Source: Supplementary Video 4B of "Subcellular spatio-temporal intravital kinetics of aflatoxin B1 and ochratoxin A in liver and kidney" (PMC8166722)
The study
The authors use two-photon microscopy in anaesthetised mice to follow two blue-autofluorescent mycotoxins, ochratoxin A and aflatoxin B1 (AFB1), through compartments of intact kidney and liver.

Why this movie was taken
It belongs to the AFB1 liver experiments. The exposed left liver lobe of a mouse (probably wild-type C57Bl6/N) is imaged with a 40× water objective. Red is TMRE, a mitochondrial membrane potential dye given beforehand to show tissue morphology; blue is AFB1 autofluorescence plus any tissue background. A few seconds of baseline are recorded before an intravenous bolus of AFB1 (1.5 mg/kg). At the end of imaging the green-fluorescent bile acid analog CLF is injected to confirm the position of bile canaliculi. Single panel; printed clock 0.0 to 116.9 min; scale bar 20 µm.

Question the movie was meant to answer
Does the blue signal change in the sinusoids, hepatocyte cytoplasm, hepatocyte nuclei and bile canaliculi after AFB1 injection, when, and for how long?

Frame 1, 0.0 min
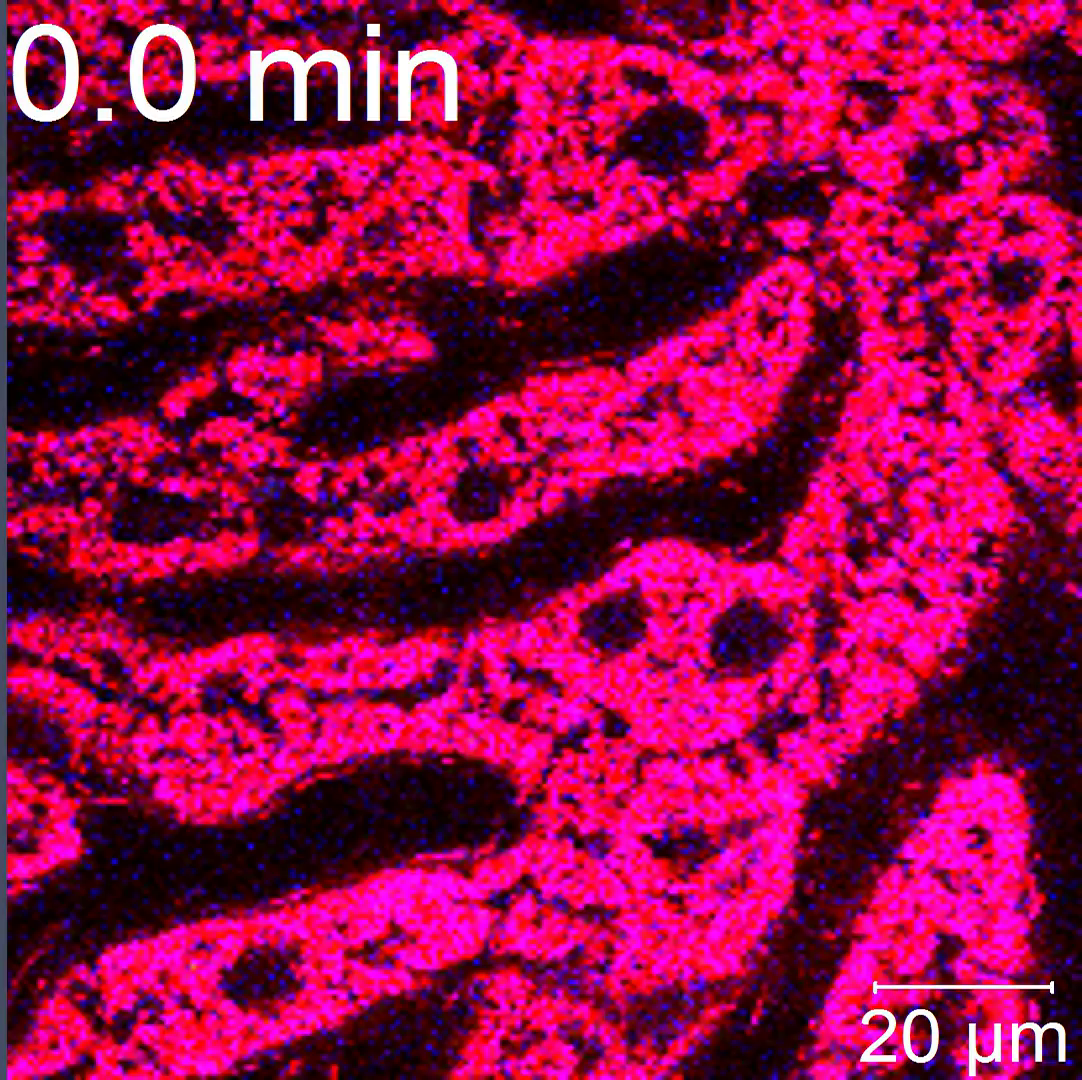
This is living liver, in which hepatocytes form plates one or two cells thick, separated by blood-filled sinusoids. The hepatocytes are energised at this point: TMRE, a cation drawn in by the negative mitochondrial matrix, packs their cytoplasm with dense granular signal. It leaves the round nuclei dark, and two nuclei lying close together probably belong to one binucleate hepatocyte. The sinusoids run as dark channels about 8 to 12 µm wide between the plates, their plasma and blood cells holding little of either signal. Bile canaliculi, the roughly 1 µm channels sealed between neighbouring hepatocytes, probably lie along some thin dark seams within the plates, but cannot be identified securely yet.

Normally, solutes leave the blood through the fenestrated endothelium, enter hepatocytes across the sinusoidal membrane, are metabolised, and exit to bile or back to blood. AFB1 is small and lipophilic, and in hepatocytes cytochrome P450s convert it to a DNA-reactive epoxide, so its access to nuclei matters.

The toxin has not visibly arrived: sinusoids and nuclei show only sparse speckle in the AFB1 channel. The cytoplasm already emits there, most likely from NAD(P)H, much of it mitochondrial. Any uptake must therefore be judged as a rise above this background.

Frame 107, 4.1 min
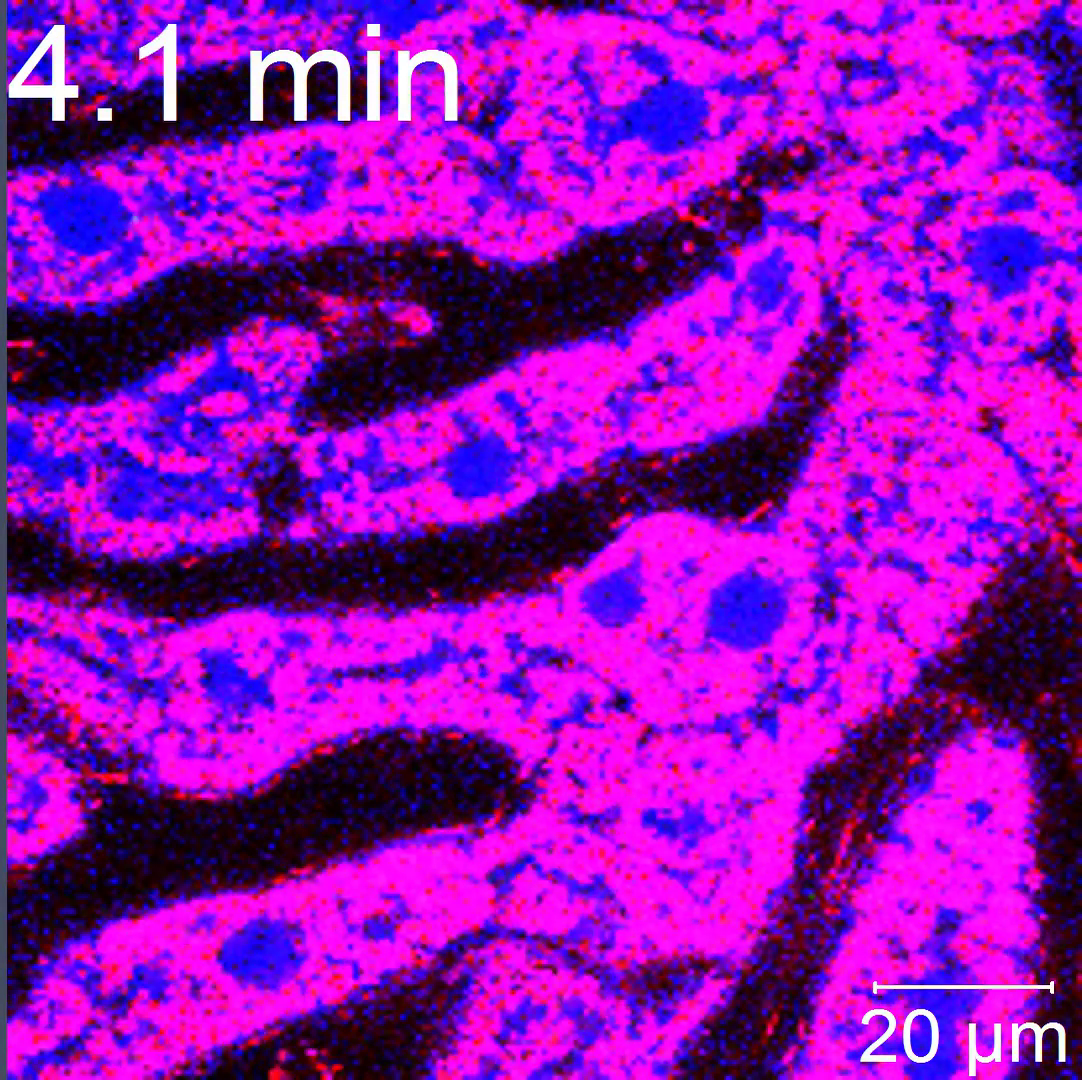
Hepatocytes take up AFB1 within seconds of its arrival. Cytoplasm and nuclei begin to rise together in the AFB1 channel at about 0.5 min, are clearly up by 0.6 to 0.7 min, and most reach the top of the display range by about 0.9 to 1.0 min, so filling takes roughly 25 s. Nuclei, dark before, now stand out because they lack TMRE; since NAD(P)H background there was low, this is mostly toxin or fluorescent metabolites. No lag between cytoplasm and nucleus is resolved, as expected if a small lipophilic molecule diffuses across membranes and through nuclear pores. The signal cannot separate free AFB1 from DNA adducts. Saturation hides the true peak; the dimmer left-hand hepatocytes, which do not saturate, are brightest from about 1.4 min.

Those left-hand hepatocytes fill several seconds after the central plates, probably reflecting local perfusion. Sinusoids gain only a faint haze that tracks the surrounding hepatocytes, with no earlier blood peak; rapid extraction fits, although absorption by blood may hide some toxin. By 4.1 min cytoplasm and nuclei have both just begun to ease, so loss has probably started. Canaliculi show no clear enrichment, and retained TMRE argues against acute mitochondrial depolarisation.

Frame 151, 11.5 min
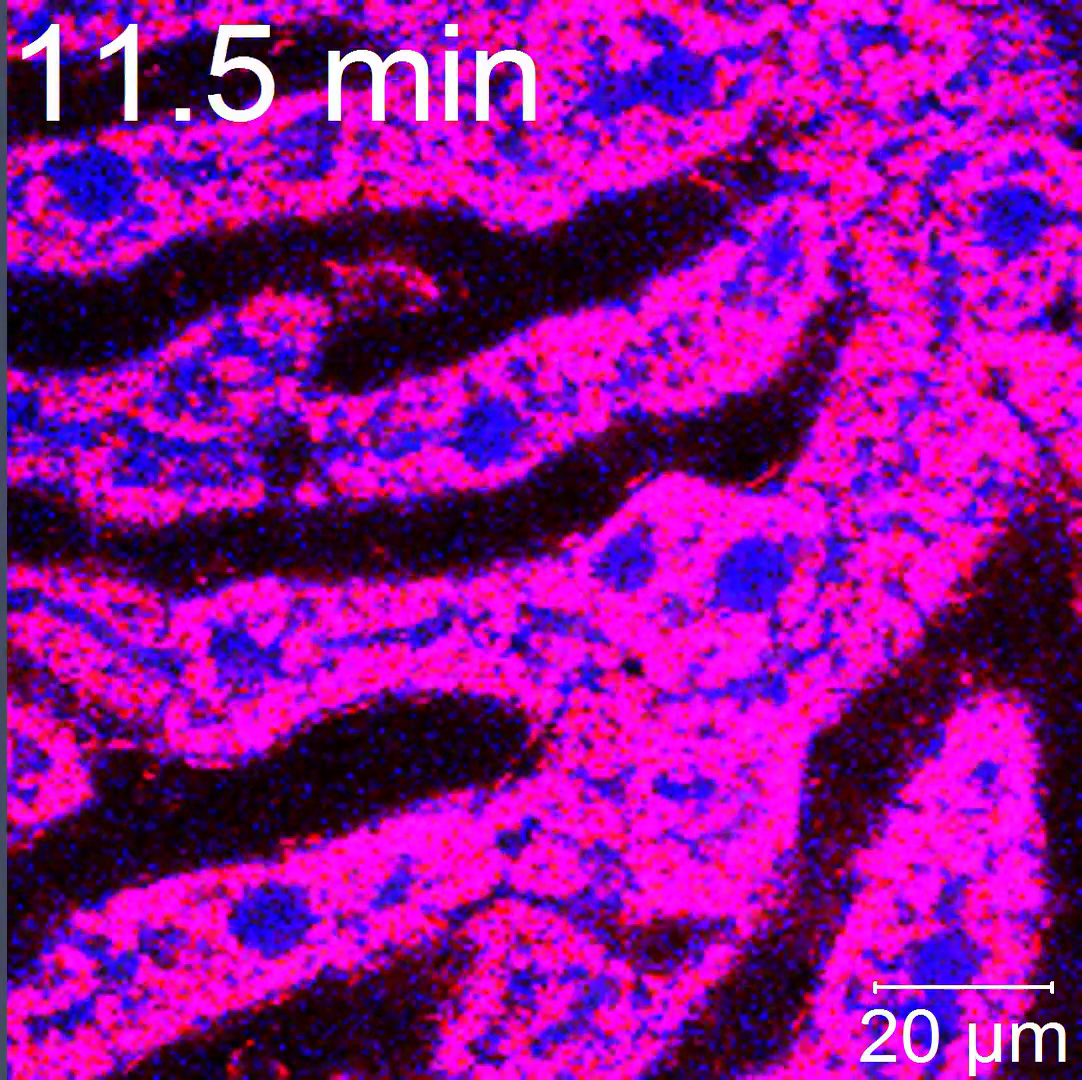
Hepatocytes are now clearing the toxin, far more slowly than they took it up: filling took seconds, while this decline is spread over minutes. Nuclei that were evenly bright in the AFB1 channel at 4.1 min dim gradually and look grainy by 11.5 min, though still above baseline. The cytoplasm loses AFB1 signal too, leaving more TMRE-only flecks. Nuclei dim together across the plates, so focus drift is an unlikely cause, but bleaching could contribute. Much of the nuclear pool is therefore probably mobile, leaving as cytoplasmic toxin is metabolised or exported; a small bound fraction could go unnoticed.

Sinusoids stay dark, so any return to blood is too dilute to see. Thin TMRE-poor seams within the plates carry AFB1-channel signal and may be canaliculi, but they show no clear rise.

A TMRE-positive cell with little AFB1-channel signal stays put in one sinusoid, probably a Kupffer cell. Hepatocyte mitochondria remain polarised.

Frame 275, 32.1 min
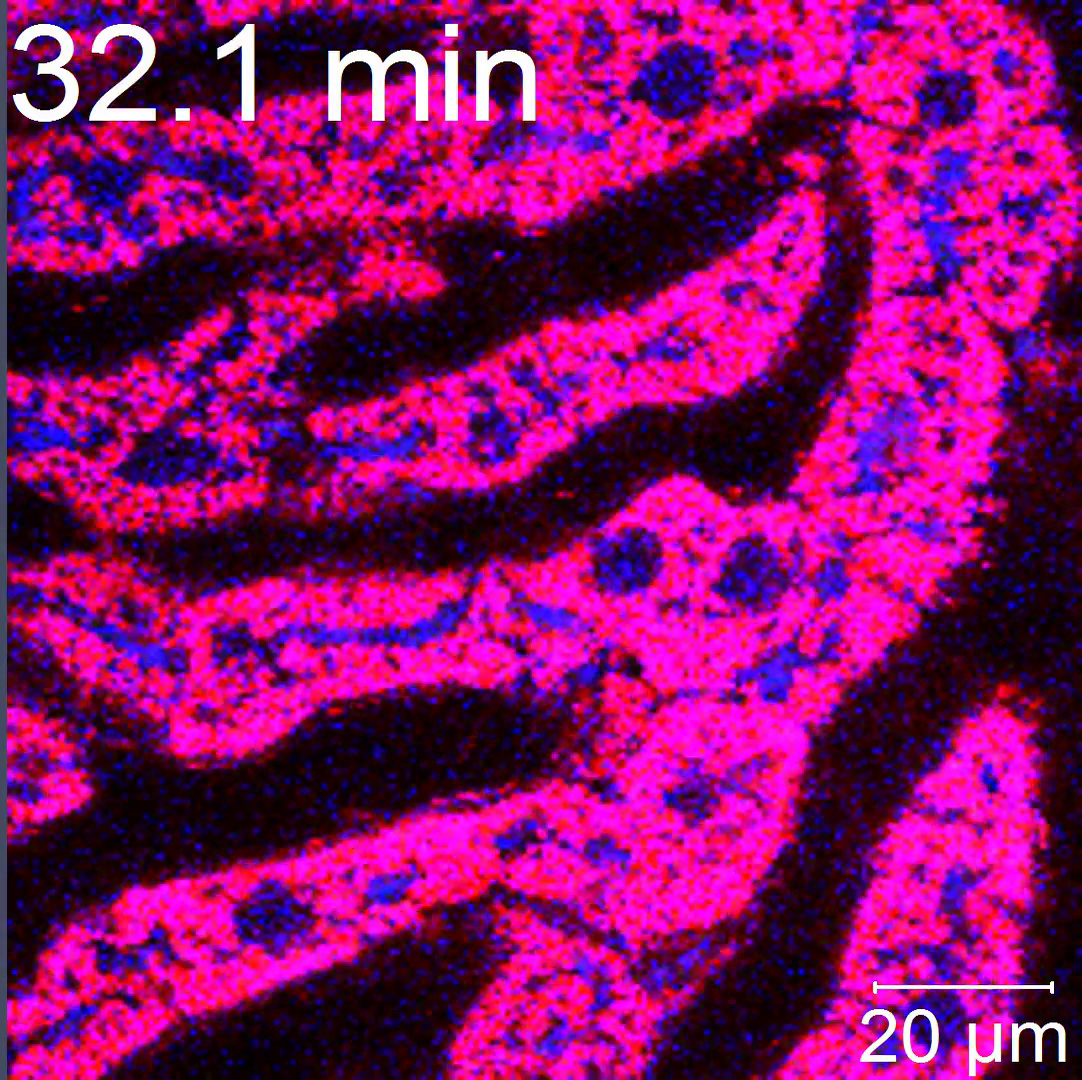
Hepatocytes have now cleared about half of the nuclear toxin signal seen at 11.5 min, while fluorescence is held along what are probably bile canaliculi. Nuclei keep fading in the AFB1 channel without levelling off: their excess over the pre-dose level halves in roughly 20 min. The cytoplasm fades too, leaving TMRE to dominate. The long seam in the central plate barely dims, so from about 16 to 21 min it overtakes both the cytoplasm beside it and the nuclei, reversing the earlier order. Over the same period it briefly outshines the cytoplasm in the CLF channel too, probably the tail of the toxin's emission, although no CLF has been given.

That pattern suggests hepatocytes are secreting AFB1 or fluorescent metabolites into bile. Mouse hepatocytes metabolise AFB1 quickly, chiefly to aflatoxin P1 and glutathione conjugates [PMC10567917]; Mrp2 is a possible carrier of the conjugates, but the signal cannot identify the molecule, and CLF must confirm the canaliculi.

The focal plane shifts at about 17 to 21 min, sharpening some seams, so part of the gain is optical. The presumed Kupffer cell now merges with the neighbouring plate and may instead be a hepatocyte edge. Sinusoids remain dark, and hepatocyte mitochondria still retain TMRE.

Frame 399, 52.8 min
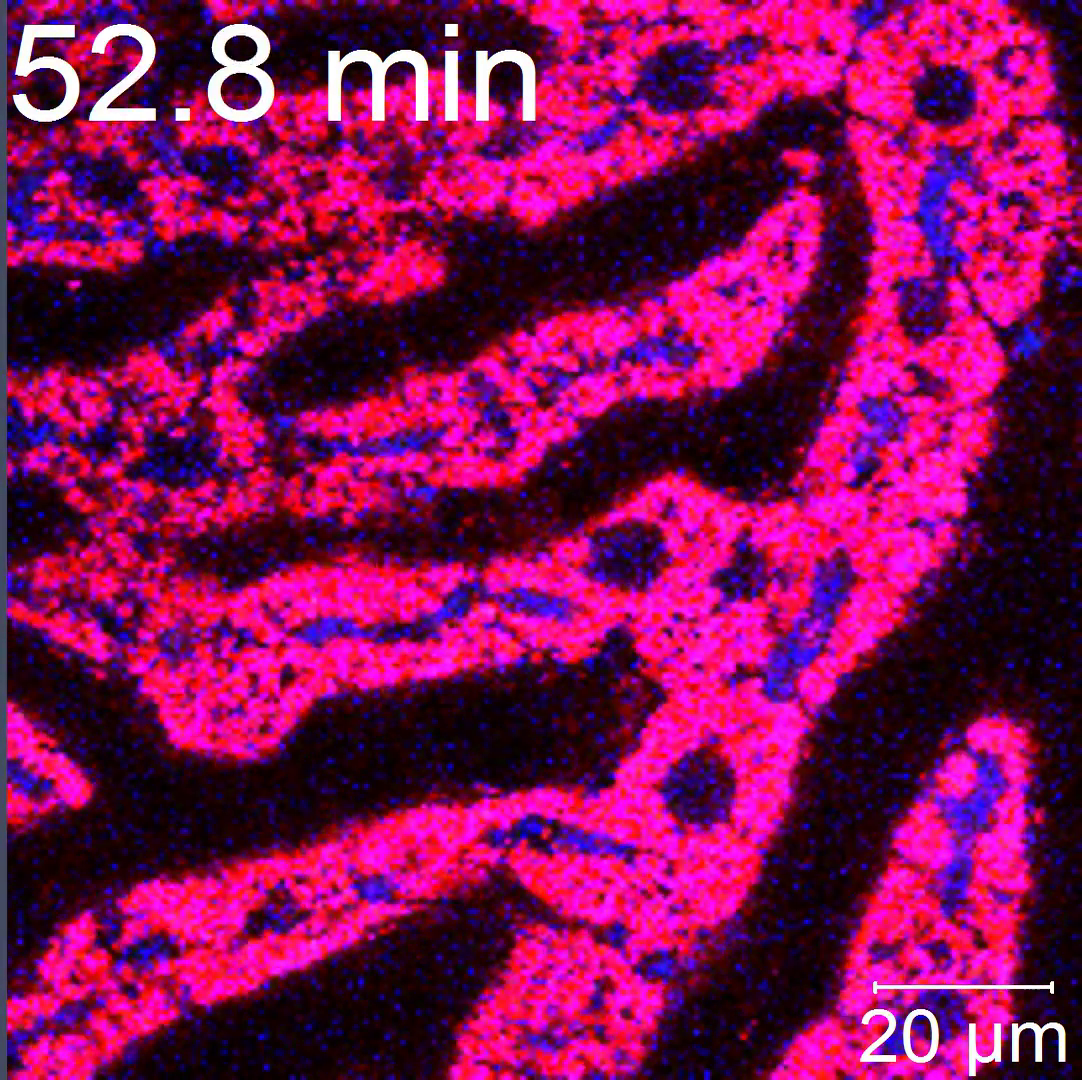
Hepatocytes are still clearing the toxin and have not reached a steady state. Nuclei lose more than half of their remaining excess in the AFB1 channel over these 20 min, at the same pace as before, with a half-time near 20 min. The fall is shared by the neighbouring pair and by nuclei in other plates, so it is not a focus effect in one pair; bleaching could still contribute. The cytoplasm declines slowly towards its pre-dose background, which is probably largely NAD(P)H.

The probable bile canaliculi stay brighter than the nuclei, but they have now begun to fade too: the long seam in the central plate dims by about a fifth and ends barely brighter than the cytoplasm around it. Because bile flows, this slow decline suggests that secretion continues at a falling rate as the hepatocytes empty; pericanalicular lysosomes could also hold some signal. A seam beside the nuclear pair becomes clear from about 45.8 min, but neighbouring nuclei change size as the focal plane drifts, so this is not evidence of increased export.

The presumed Kupffer cell is still joined to the plate by a TMRE-rich bridge, making it more likely a hepatocyte edge. Sinusoids stay dark and mitochondria stay polarised.

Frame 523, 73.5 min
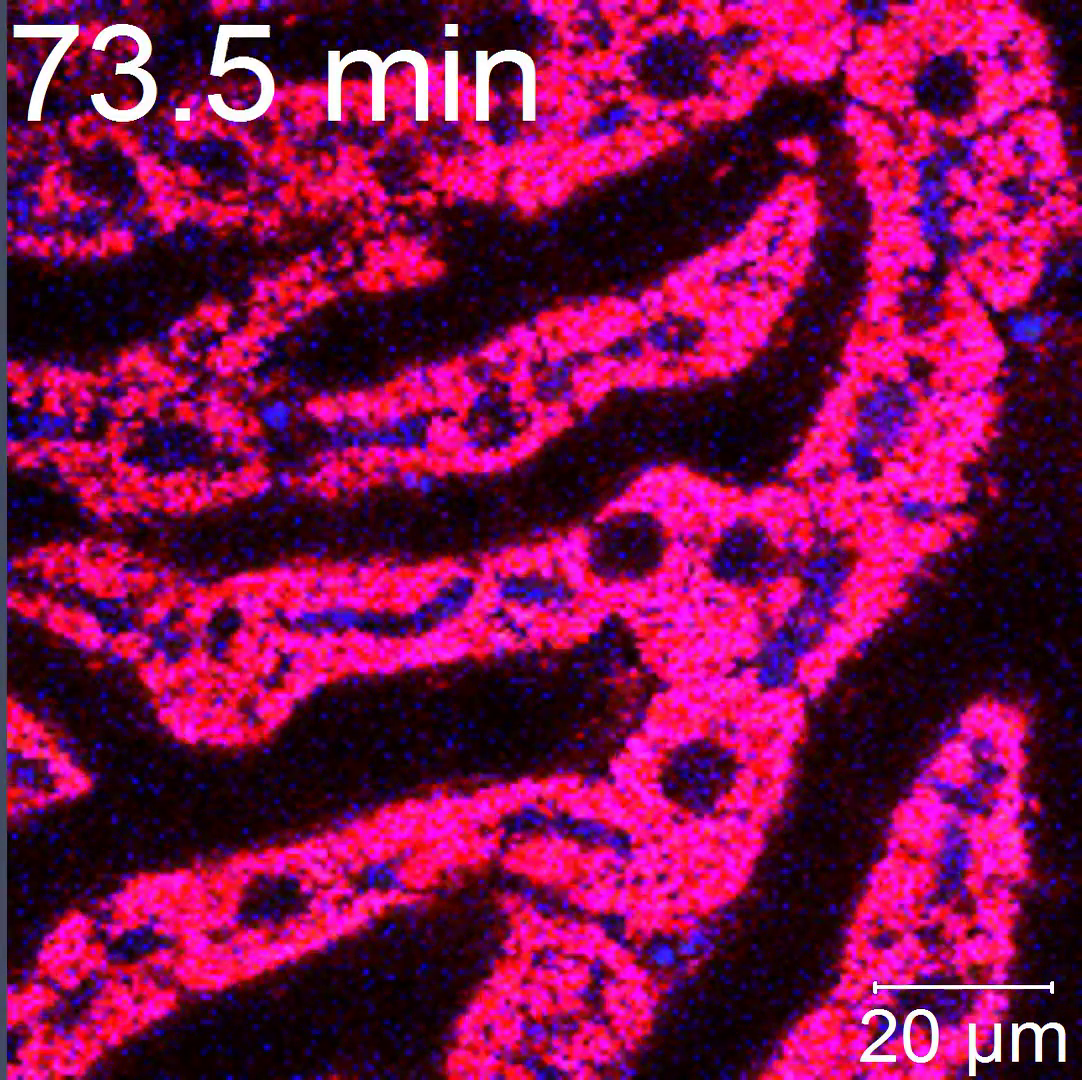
Hepatocytes are probably delivering less and less toxin-derived fluorescence to bile, as the likely canaliculi continue to fade. The long seam in the central plate loses about a quarter of its AFB1-channel signal and drops below the cytoplasm beside it, while nuclei again lose about half of their small remaining excess. Falling supply, while bile carries earlier material away, would explain both. The focal plane shifts, most clearly around 63 min, enlarging one nucleus of the followed pair and exposing others, so part of the seam change may be optical.

Compact spots with AFB1-channel signal and little TMRE become brighter at plate edges beside sinusoids. They hold their places and also gain signal in the CLF channel. Their position fits stellate cells or lysosome-rich Kupffer cells. Similar spots are present before any rise in another liver recording from this study, so at least part of their signal is probably endogenous, though trapped toxin cannot be excluded.

Hepatocyte cytoplasm has also slowly brightened in the CLF channel, in grains that spare the nuclei, although no CLF has been given. TMRE is not rising, so its spillover is unlikely; flavin or light-induced autofluorescence is possible.

Brief TMRE-positive flecks within the sinusoids are probably passing blood cells, suggesting continued flow. Hepatocyte mitochondria remain polarised.

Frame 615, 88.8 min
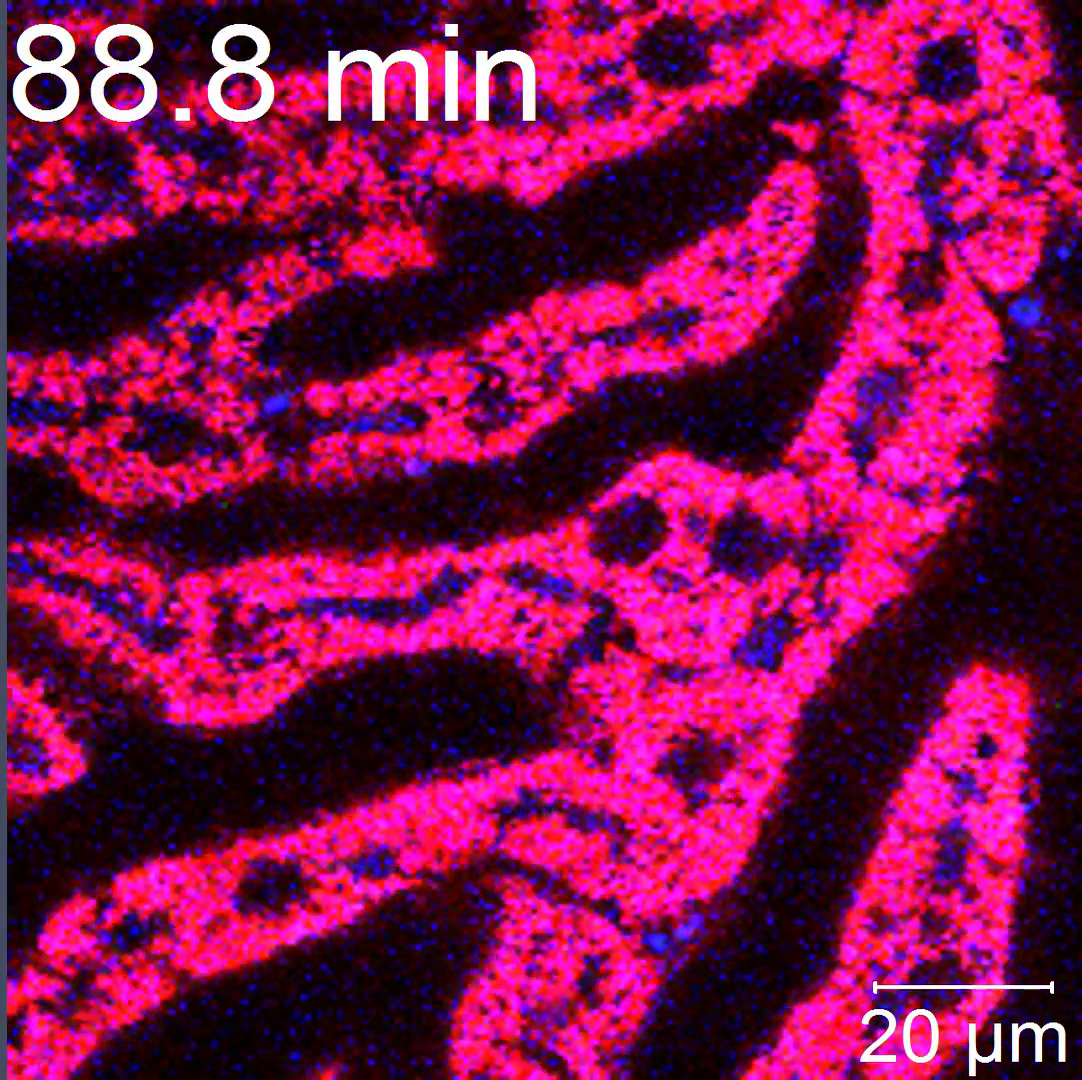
Hepatocytes remain in the late clearance phase, and the likely canaliculi continue to lose fluorescence slowly. The long seam within the central plate keeps its course and dims in the AFB1 channel mainly before about 82 min, ahead of the latest focal shift, so the fading is probably not just optical. Dwindling hepatocyte supply with continued bile drainage would explain it, though bleaching may add to it. Nuclei stay dark with sparse speckle and are now close to their pre-dose level, showing no return of toxin to them.

The compact spots at plate edges do the opposite: they hold their positions and keep brightening slightly, in both the AFB1 and CLF channels, while the seams fade. That fits a fixed store in a non-biliary cell rather than toxin in transit. The continued gain favours lysosomal or lipofuscin-like pigment, possibly enhanced by the imaging light, over a fixed amount of stellate-cell retinoid, but slow trapping of toxin-derived material remains possible.

By 88.8 min the plane has shifted: a nucleus in the lower plate looks smaller and less distinct, and hepatocyte cytoplasm now occupies the former end of a sinusoid. This is not evidence of swelling or sinusoid closure. Mitochondria retain TMRE, so no gross depolarisation is evident.

